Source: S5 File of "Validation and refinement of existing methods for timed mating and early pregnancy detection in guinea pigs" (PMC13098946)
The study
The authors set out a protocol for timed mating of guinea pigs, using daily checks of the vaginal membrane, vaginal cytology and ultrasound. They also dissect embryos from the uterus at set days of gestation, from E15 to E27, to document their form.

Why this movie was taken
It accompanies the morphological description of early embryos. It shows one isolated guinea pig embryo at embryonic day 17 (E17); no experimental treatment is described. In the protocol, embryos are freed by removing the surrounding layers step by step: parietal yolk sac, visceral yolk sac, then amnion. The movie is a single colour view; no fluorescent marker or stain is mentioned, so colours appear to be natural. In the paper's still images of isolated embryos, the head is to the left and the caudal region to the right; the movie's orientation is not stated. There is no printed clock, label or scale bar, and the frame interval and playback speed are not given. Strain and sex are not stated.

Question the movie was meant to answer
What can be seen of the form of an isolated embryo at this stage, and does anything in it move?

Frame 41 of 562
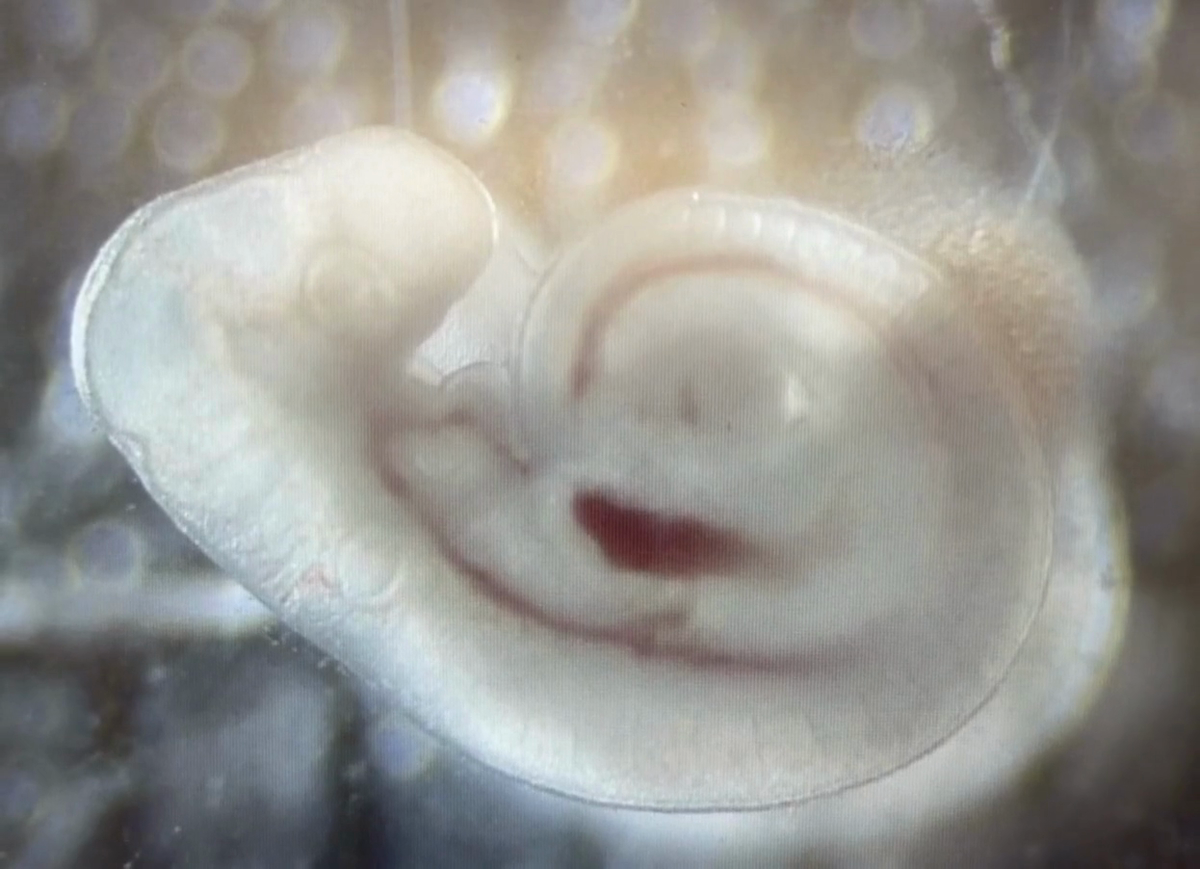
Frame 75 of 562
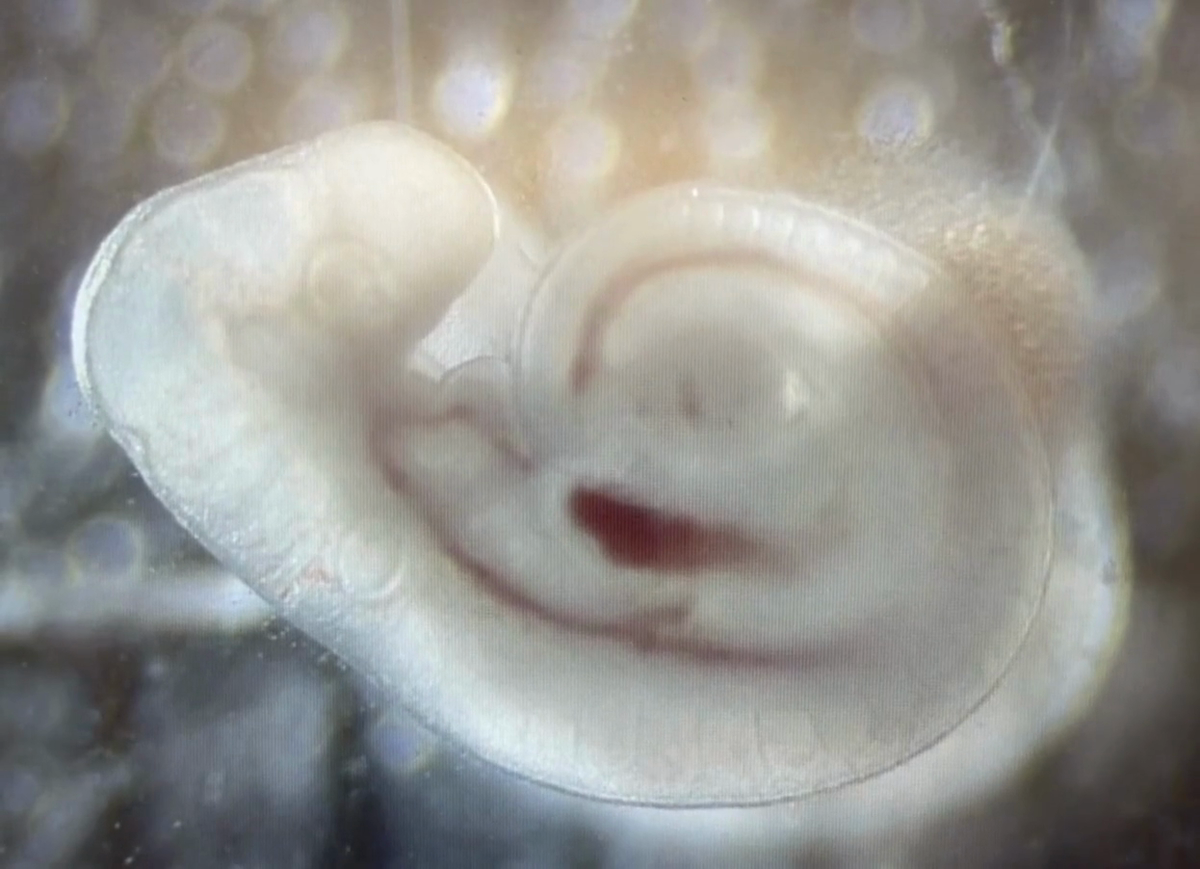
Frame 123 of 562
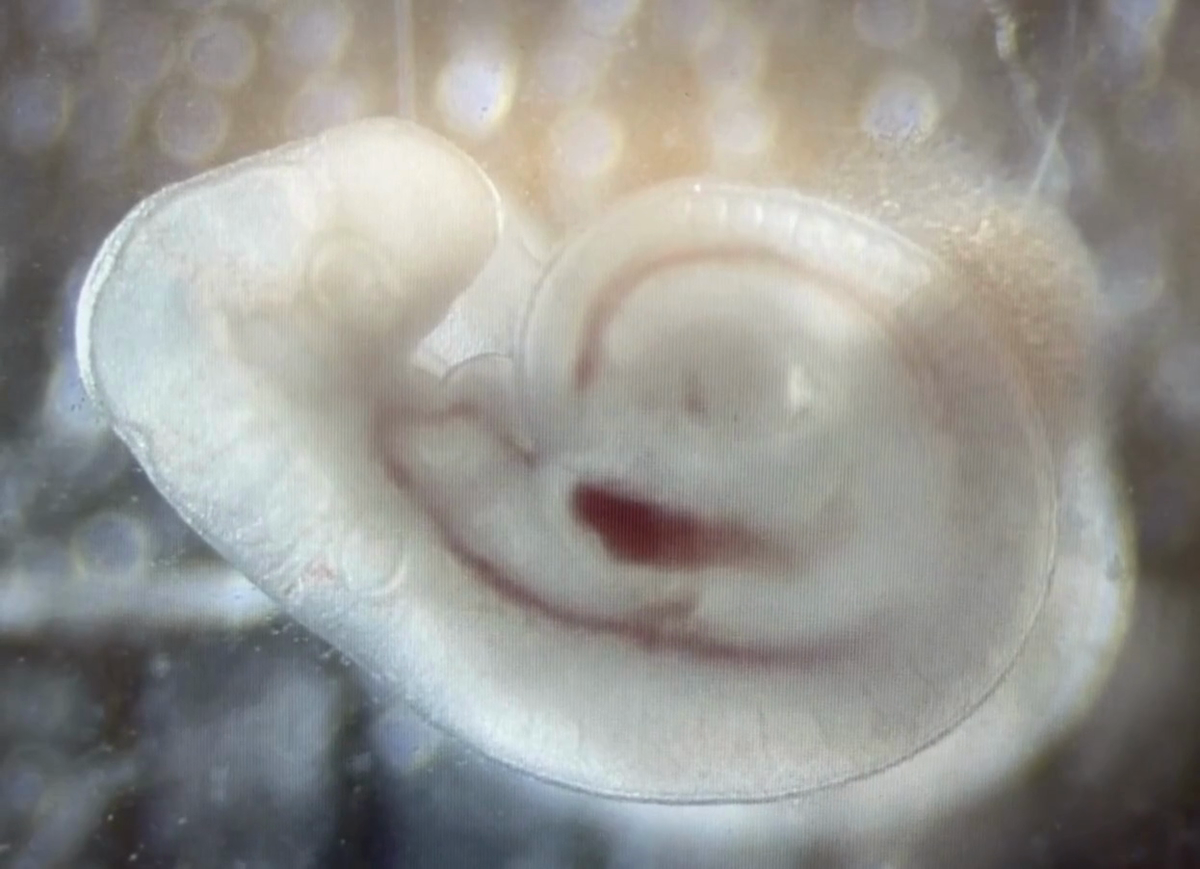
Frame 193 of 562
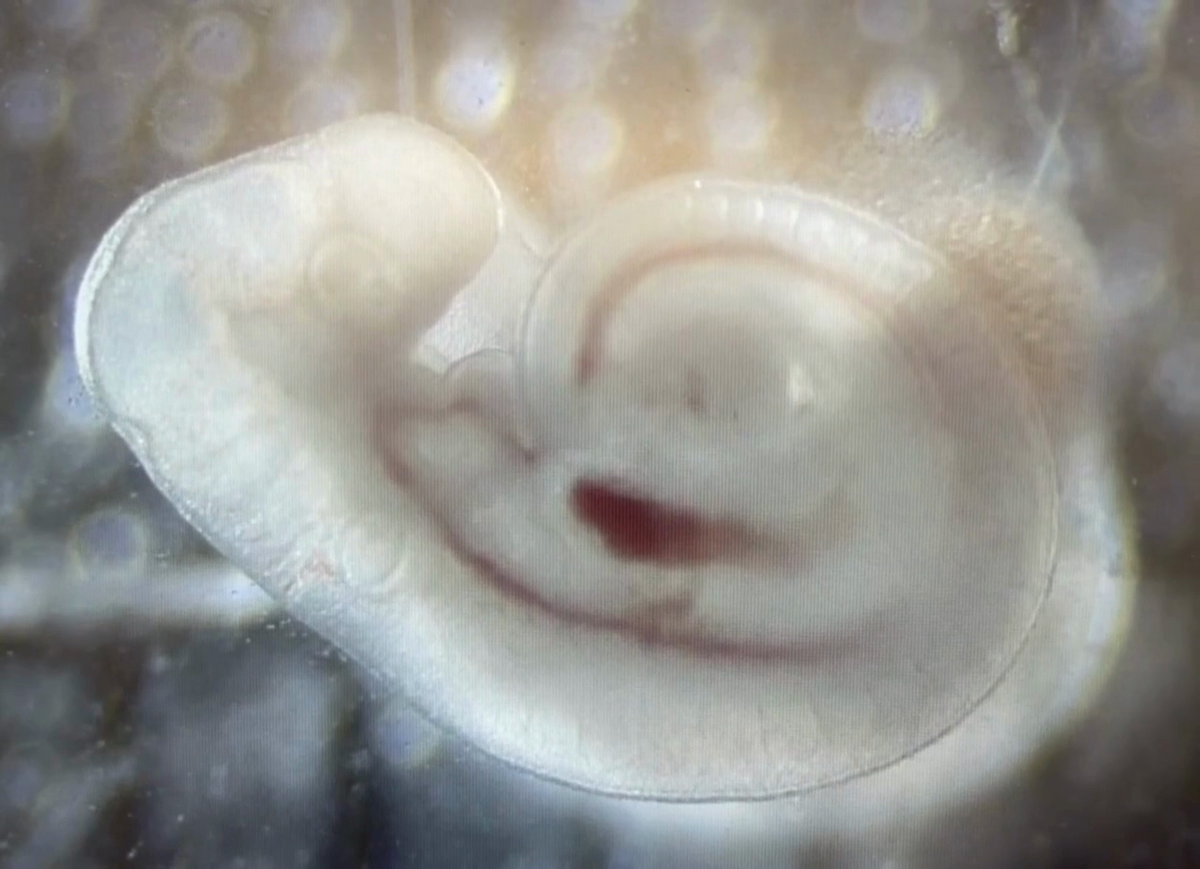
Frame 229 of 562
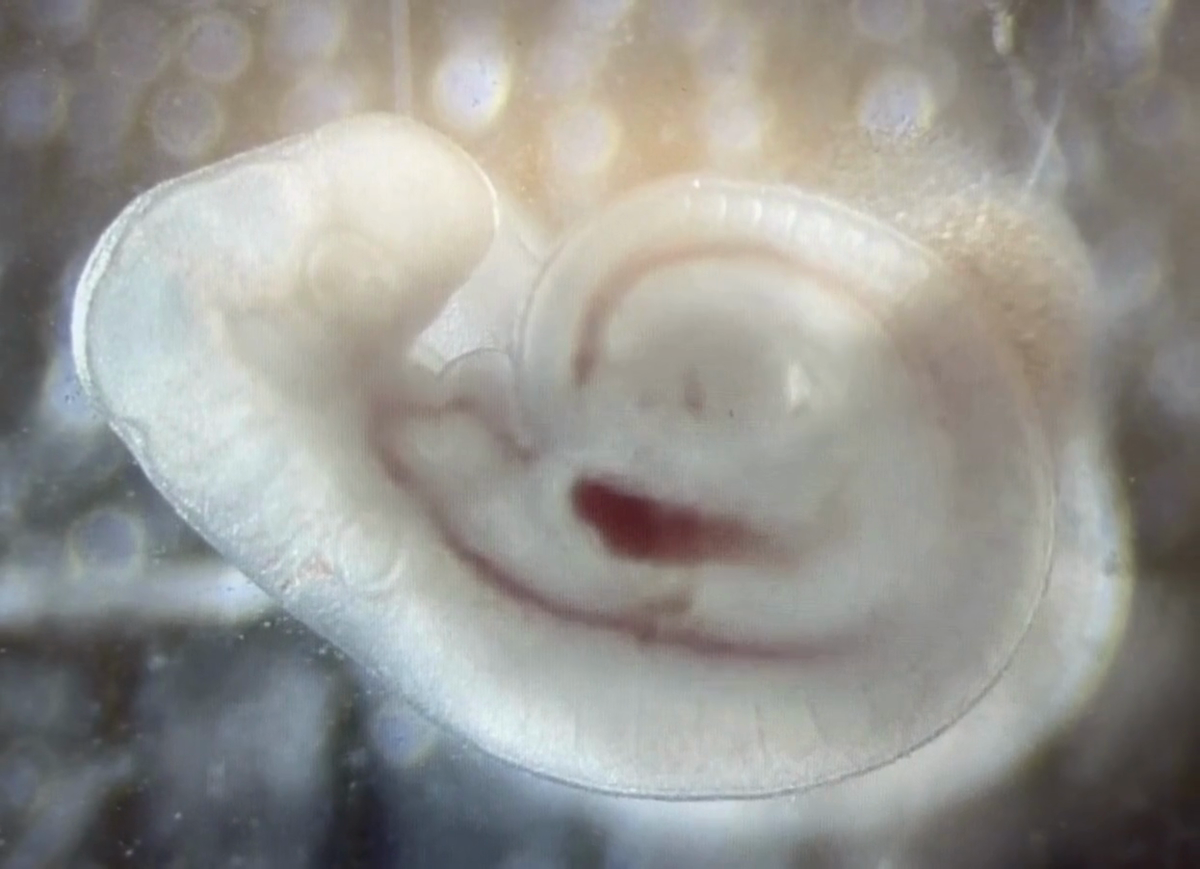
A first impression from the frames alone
Each beat shifts blood inside the pool but produces no visible vessel pulse. Seen: the head end of the pool thins while the tailward part fills, then the blood returns; the notes record no fall in total pool signal, and the trunk, arch and tail vessels keep their filling and course. Inference: excitation and contraction survive while effective forward pumping is weak or absent, perhaps because the extraembryonic circuits are cut or the stroke goes backward. Vessels that stay evenly filled could still carry steady flow unseen.

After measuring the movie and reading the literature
Slow heartbeats shift blood without visible vessel pulse
In one dissected guinea pig embryo, each of four slow heartbeats moves blood from one end of the heart to the other, while four stretches of body vessel show no colour pulse of about 10% or more; the film cannot show whether blood flows onward.

First, what could not be tested: no velocity can be measured in these vessels, so the idea that the heart has stopped pumping forward is unproven. All counts come from one embryo and one movie.

The dark red pool is blood in the beating heart: it lies where the authors mark the heart in Fig 5F. After removing camera drift I followed redness at both ends. On 4 of 4 beats, steepest at frames 30, 201, 368 and 535, the head end pales while the tailward part darkens within about 12 frames. Return is half complete 17-21 frames after the peak in the three beats filmed in full. The two ends change in opposite directions and nothing else changes colour comparably, so this is not exposure or drift.

The vessels show no pulse in 0 of 16 vessel-beat pairs. I then searched every delay up to 156 frames: none of the four stretches beat its surrogates. A 10% pulse would have been found at every delay tested in all four; a 5% pulse often would not. My earlier limit of 5% was too tight.

Several results complicate the story. Total pool signal does not hold; it rises about 5% on 4 of 4 beats. The pool is nearly black, so spreading it out reveals more redness, and ejection could be hidden. The caudal trunk pales slightly at beats 3 and 4, close to threshold. The tail vessel is nudged by a fraction of a pixel on all four beats: recoil, or a weak pressure effect. Onset comes in two steps that may be contraction or screen refresh. Kymographs are spoiled by moire.

The stroke's direction cannot be named. Tailward movement is backward if the head-end part is ventricle, and ordinary filling if it is atrium.

The likeliest account is ordinary: a slowing heart in an embryo stripped of its membranes, trading blood between chambers. At an assumed real-time 30 frames per second it beats about 11 times a minute, against about 109 in cultured E9.5 mouse embryos. The nearest opened paper shows forward and backward flow within a beat in warm mouse hearts; very slow beats in a cold-stored human embryo are also on record. Only the species and the pulse limit are new.

The paper says circulation and heartbeat are visible and plots neither; its protocol text gives no embryo medium, temperature or frame rate that I found. The ultrasound movies cannot test the point. The useful remainder is a caution: the clip shows a heartbeat and filled vessels, but I could not measure circulation in it.

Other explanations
1. Useful forward flow that this camera cannot see (about 0.25). For: filled vessels, pulse limit about 10%, tail-vessel nudge on 4 of 4 beats. Against: long pauses between beats would need strong damping to give smooth flow. Not excluded.
2. Retrograde stroke (subtype of the main account, direction undetermined). For: blood moves tailward, where the inflow of an early heart usually lies; retrograde phases occur in early mouse hearts. Against: chamber identity cannot be read; if the head-end part is atrium the same movement is forward filling.
3. Atrium beats while the ventricle fails to eject (subtype, about 0.15). For: tailward part fills and drains back. Against: no wall seen; the two-step onset may be display refresh.
4. Stagnant or clotted vessels in which no pulse could travel (compatible with the main account; not separable here).
5. Drift, focus or exposure artefact (below 0.02). Against: opposite sign at the two pool ends, 4 of 4 repeats, nothing comparable elsewhere after registration.

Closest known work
PMC7403774 (opened, passages), nearest: Doppler OCT of E9.25 mouse hearts, 37 C, yolk sac intact, 1.5-2 Hz, active circulation; forward and retrograde flow within a beat. Same: bidirectional blood movement in an early mammalian heart. Differs: maintained culture, velocity measured, forward flow present.
PMC9225347 (opened, passages): cites a cold-stored human embryo whose heart tube contracted every 20-30 s as it warmed. Same: very slow regular beats in an isolated mammalian embryo. Differs: no vessel pulse in the passages read.
PMC3229565 (opened, passages): cultured E9.5 mouse embryos about 109 beats/min; hypoxia slows by 15.8%. Differs: far milder slowing, no flow.
PMC3936829 (opened, passages): medaka kept at 15 C show back-and-forth cardiac blood flow. Differs: fish, developmental exposure.
PMC2773122 (abstract only): reversing atrium-ventricle flow before valves form.
Left as new: only the species and stage, and a colour-pulse limit in 1 embryo.

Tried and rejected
Pool total as a test of ejection: rejected; the core is near black and the total rises on 4 of 4 beats. Vessel kymographs for steady flow: moire and compression dominate, uninformative. My earlier limit of about 5% for vessel pulses: holds only roughly in phase and was not robust at other delays; widened to about 10% after a surrogate and injection test. Two-step onset as atrium then ventricle: display refresh or codec not excluded. Head and arch shifts: not significant against back and tail references; a tail-against-back nudge remained. S4 heart rate: no valid value. First load failed, missing module.

